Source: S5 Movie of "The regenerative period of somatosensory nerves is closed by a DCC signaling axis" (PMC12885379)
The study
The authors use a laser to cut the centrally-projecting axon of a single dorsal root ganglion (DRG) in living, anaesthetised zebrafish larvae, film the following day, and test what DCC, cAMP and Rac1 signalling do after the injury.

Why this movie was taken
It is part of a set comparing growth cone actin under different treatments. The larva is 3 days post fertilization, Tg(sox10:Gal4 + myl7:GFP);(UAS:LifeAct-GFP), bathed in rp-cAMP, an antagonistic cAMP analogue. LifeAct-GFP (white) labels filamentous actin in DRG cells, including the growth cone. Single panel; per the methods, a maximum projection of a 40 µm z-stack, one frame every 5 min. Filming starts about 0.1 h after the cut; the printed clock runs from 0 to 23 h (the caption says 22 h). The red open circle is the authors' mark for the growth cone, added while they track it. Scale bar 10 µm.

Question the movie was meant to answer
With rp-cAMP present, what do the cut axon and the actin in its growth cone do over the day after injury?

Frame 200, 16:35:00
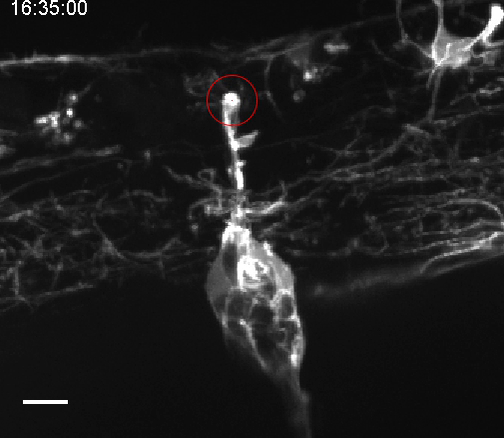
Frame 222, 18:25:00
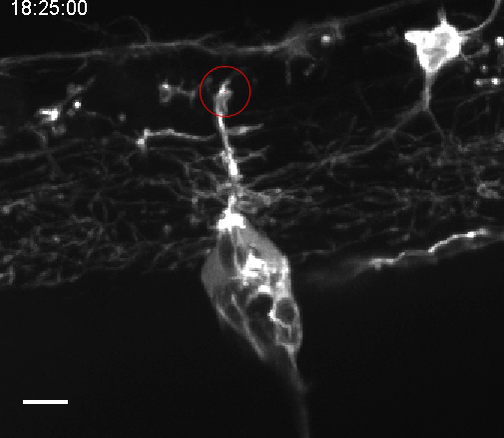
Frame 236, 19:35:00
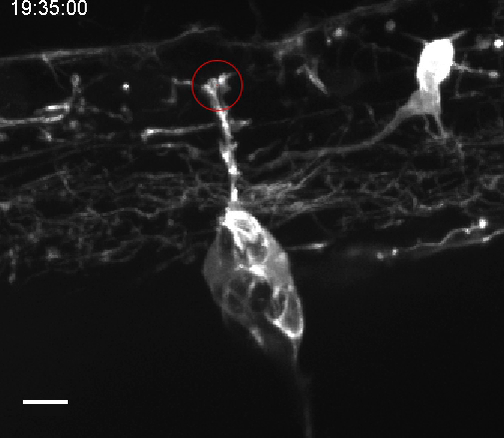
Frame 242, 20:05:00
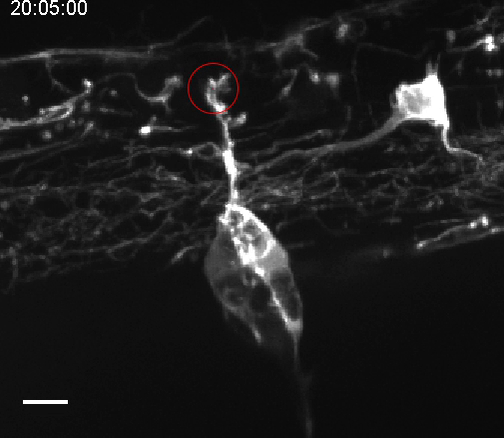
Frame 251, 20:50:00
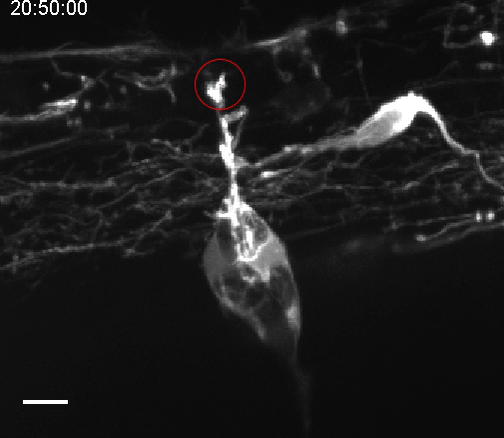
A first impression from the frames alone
A sox10-lineage cell appears to extend a process to the injured shaft before moving its soma along it. By about 17:05 a long process from this cell runs toward the lower shaft. From 19:00 the soma brightens, rounds (20:20), and shifts along that process in steps until 20:50, then partly slips back. The dim, probably nuclear region leads and dense F-actin trails. Contact before translocation suggests that the axon or root serves as anchor or attractant. The rounding also resembles mitotic entry, but no division is visible by 23:00.

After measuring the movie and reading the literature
A glial-like cell body follows its own arm
In the spinal cord next to a cut sensory nerve, one branched glial-like cell that already had a long arm pointing at the injured nerve slid its cell body 20-24 micrometres along that arm over two hours, stopped well short of the nerve and slipped slightly back; whether the injury or touching the nerve caused this is untested.

No test here decides cause: there is no uninjured root, no depth data, no lineage marker, and the arm was never cut. What can be judged is the movement itself.

A branched sox10-lineage cell lies in the spinal cord to the right of the cut root. By eye, an oblique arm from it toward the lower shaft is present from about 14:15-15:35, although it is dim and its brightness does not separate it from nearby tract neurites. The body stays nearly still until about 18:20, brightens, and between about 19:05 and 21:00 travels 20 µm uncorrected or 23-24 µm after registration to the ganglion, along the line of the arm. Two drift estimates differ, but both leave the movement. Travel is almost continuous rather than clearly stepped. The cell stops 34 µm short of the shaft, and its rear slips back 3-4 µm.

While it moves, LifeAct is densest at the rear; after it stops the difference is gone. The rear is saturated and the front measurement includes process, so this is semi-quantitative. The dim leading oval is probably the nucleus, unproved. The cell is compact around 20:10-20:25, keeps its processes and becomes a spindle with no daughters, which fits migration better than division.

So arm-first soma movement is supported, in one cell. Contact as anchor or attractant is not established. The delay, the stop and the slip count against it. Among five other movies, one (S6, Rac1 inhibitor) clearly repeats the sequence: branches overlap the regrowing tip and the body then advances about 15 µm in 30 min, some of it perhaps elongation; yet by eye it was approaching earlier. In DMSO movie S3 processes reach the growth cone, but soma movement is not established and a rounded cell there may divide. S11 is suggestive; S4 and S7 show none on sparse sheets.

The source paper does not report the cell in the text searched, Figs 5 and 6 or the reviewer file. Its glial tracking concerns nuclei around the ganglion. The nearest paper, PMC9207214, shows oligodendrocyte progenitors with the same reporter touching the root entry zone during normal development; cultured progenitors move at comparable speed. What remains new is an after-injury example with rear-heavy actin. The finding is therefore real but modest: a new case of known progenitor behaviour, whose link to injury needs olig2 labelling, z-stacks and mock-injured roots.

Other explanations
1) Ordinary developmental OPC movement or repopulation of the laser-cleared zone, direction unrelated to the axon: about 50% as cause of direction, compatible with the mode above. For: motile stage, cleared tissue, soma stops short. Against: overlap with regrowing tip in S6 and S3.
2) Contact-triggered anchoring or attraction by injured shaft (first reader): about 20%. For: order arm then soma; S6 body moves just after overlap. Against: the delay, stop, slip and pre-overlap approach above.
3) Arm passing at another depth: about 30% for contact; does not explain away the soma movement. For: maximum projection, many tract neurites. Against: bright patch at the junction from frame 251.
4) Mitotic rounding: about 8%. For: compact bright cell at frames 243-246; in S3 a rounded cell at 227-231 followed by two bodies by 265. Against: in the main movie both processes persist, travel began earlier and no daughters appear.
5) Another sox10-driver cell, such as a neuron or astroglial cell: about 20%. For: long unbranched stretches late. Against: many fine branched processes earlier.
6) Drift, focus or display artefact: under 3%. Movement is 20 µm uncorrected and larger after correction; rear edge moves. Saturation limits actin numbers only.

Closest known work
Nearest, PMC9207214 (opened): same sox10:gal4; uas:lifeact-gfp reporter; OPCs extend a process that contacts the DREZ (their Fig 3E); 80% of the directed OPCs contact the DREZ before halting; contact about 4.06 h after axon entry (n = 6), then 17.1 µm dorsal migration; entry of the axon is needed. Left as new here: after axotomy at 3 dpf, a soma following its own arm toward the root with rear-heavy LifeAct, in one measured cell plus one S6 cell.
PMC3648797 (opened): cultured OPCs move in a saltatory way, about 10 µm/h, with frontal soma swelling. Same: start-stop soma movement at similar speed (10-12 µm/h here). Differs: culture, no injury, no LifeAct.
PMC6996490 (opened): same injury and LifeAct in DRG axons; the passages read do not report such a cell.
PMC4181976 (abstract only): OPC processes retract on meeting motor root glia; motor root, uninjured.
PMC6402705 (abstract only): microglia leave the cord after root avulsion; different cell.

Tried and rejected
Drift as the cause: rejected, although the two drift estimates disagree. Centroid slip of about 10 µm: rejected as mostly dimming below threshold; the rear edge gives 3-4 µm. Path position is clipped at 59.6 µm before frame 221, so stillness is judged from xy. Early arm from intensity: not separable from ventral neurites. S6 pre-overlap distance and positions after frame 70: rejected because blobs merge. S3 soma movement: rejected as a repeat, since the tracked body stays at x about 20-28 to frame 246 and later positions may reflect division or another cell. Stepwise motion: not supported.

